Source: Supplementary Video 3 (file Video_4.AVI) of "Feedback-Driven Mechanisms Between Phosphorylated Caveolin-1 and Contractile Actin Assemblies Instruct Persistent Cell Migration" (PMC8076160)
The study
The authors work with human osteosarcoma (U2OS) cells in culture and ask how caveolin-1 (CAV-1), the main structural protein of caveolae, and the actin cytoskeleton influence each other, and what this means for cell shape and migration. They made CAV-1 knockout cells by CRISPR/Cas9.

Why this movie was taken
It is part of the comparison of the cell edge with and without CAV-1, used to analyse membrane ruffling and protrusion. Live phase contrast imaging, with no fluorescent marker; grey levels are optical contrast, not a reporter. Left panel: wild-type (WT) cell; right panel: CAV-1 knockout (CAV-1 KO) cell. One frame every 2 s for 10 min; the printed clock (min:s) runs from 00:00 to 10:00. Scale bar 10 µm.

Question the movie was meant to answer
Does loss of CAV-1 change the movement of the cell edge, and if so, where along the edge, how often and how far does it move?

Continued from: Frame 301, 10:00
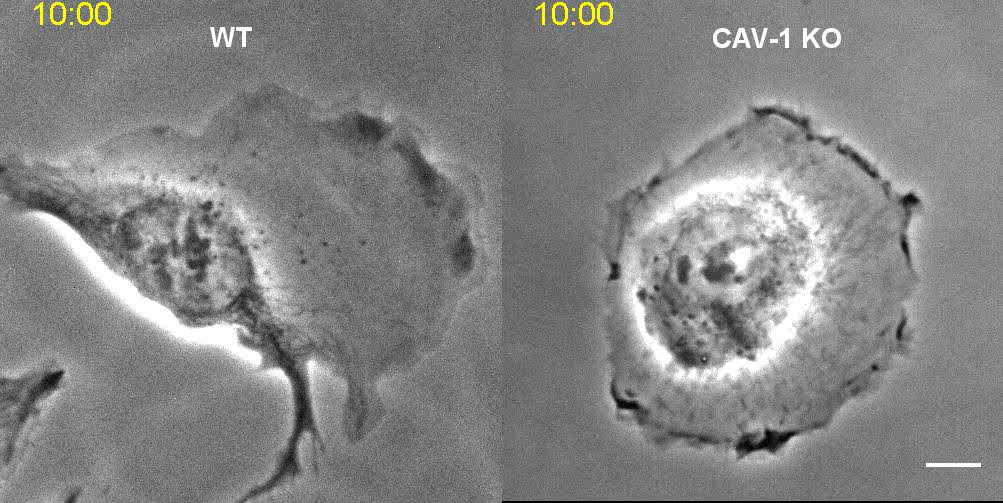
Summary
A cell's edge moves by balancing actin assembly, which pushes out thin sheet, against weak attachment, membrane tension and actomyosin pull, which fold or withdraw it. The CAV-1 KO cell ran this cycle around most of its margin. Sheets extended about 4-5 µm, then usually collapsed into dark ruffles within seconds to about a minute, as at the right corner (04:38-04:52, 05:08-05:24, 07:46-08:46). Sectors were usually out of phase, but protrusion also travelled along the edge (01:20-03:20, 02:36-03:42), and the lower margin folded almost as one around 04:00 and at 07:46. Spread area stayed nearly constant and the outline shifted by only about 1 µm.

The WT cell confined remodelling to one lamella, where dense patches formed and faded behind a better-retained rim. Its right and upper right rim gained roughly 7 µm in 10 min, in steps of about 1 µm, while the upper lobe went out and back without net gain. The lower concave rear crept inward steadily, about 0.5 µm per minute or 5 µm in all, and the tail narrowed. The WT cell therefore shows slow, polarised displacement.

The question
The movie answers partly. Where: the KO edge was active around nearly its whole perimeter, the WT edge mainly along its lamella. How often: a given KO site made roughly four excursions over 1.5 µm in 10 min (two to seven), each lasting about half a minute; the WT rim also pulsed, but by only about 1 µm on a net advance. How far: KO excursions were usually 4-5 µm, up to 6-7 µm, with almost no net gain; WT advance accumulated. With one cell per genotype, and differing shapes, the movie cannot show that CAV-1 loss causes the difference; the round KO cell might simply be less polarised or still spreading. Weak anchorage is also only a guess: mouse fibroblasts lacking Cav1 adhere more strongly to fibronectin (PMC9747151).

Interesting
1. The KO cell folds repeatedly at the same places: its apex, its right corner, and two sites on its left margin that held clumps from about 01:20 to 04:00 and again after 05:45. At clumps, successive small folds sweep inward, so persistence reflects repeated ruffling. Local adhesions or cortical actin might mark these sites. Recurrence is fairly certain; the cause is a guess. Labelled paxillin and actin would test it.

2. The WT cell narrows its broad lower tail into a thin, forked process, with a gap opening near 05:58, as its rear draws in. Contraction may be peeling adhesions there. In RPE1 cells, caveolae gather at the rear, and they are reported to promote RhoA/ROCK-driven rear retraction (PMC11509677), so the KO cell may lack a rear partly for this reason. The thinning is clear, the mechanism is not. Image CAV-1, paxillin and myosin II, inhibit ROCK, and test whether KO cells that do polarise retract tails.

3. KO protrusions move along the edge at roughly 15 µm per minute. One crossed the top from left to upper right (00:48-03:20); two others met at the bottom near 03:42 and folded together by 04:02. Sheets travelling along the perimeter are known in other cells (PMC3914813), and Rho GTPase waves coordinate edges in migrating cells (PMC7380942). The sequence is moderately certain, since the top sheet is faint at times; whether tension or GTPase activity carries it is unknown. Image tension and Rac/RhoA sensors, and re-express CAV-1.

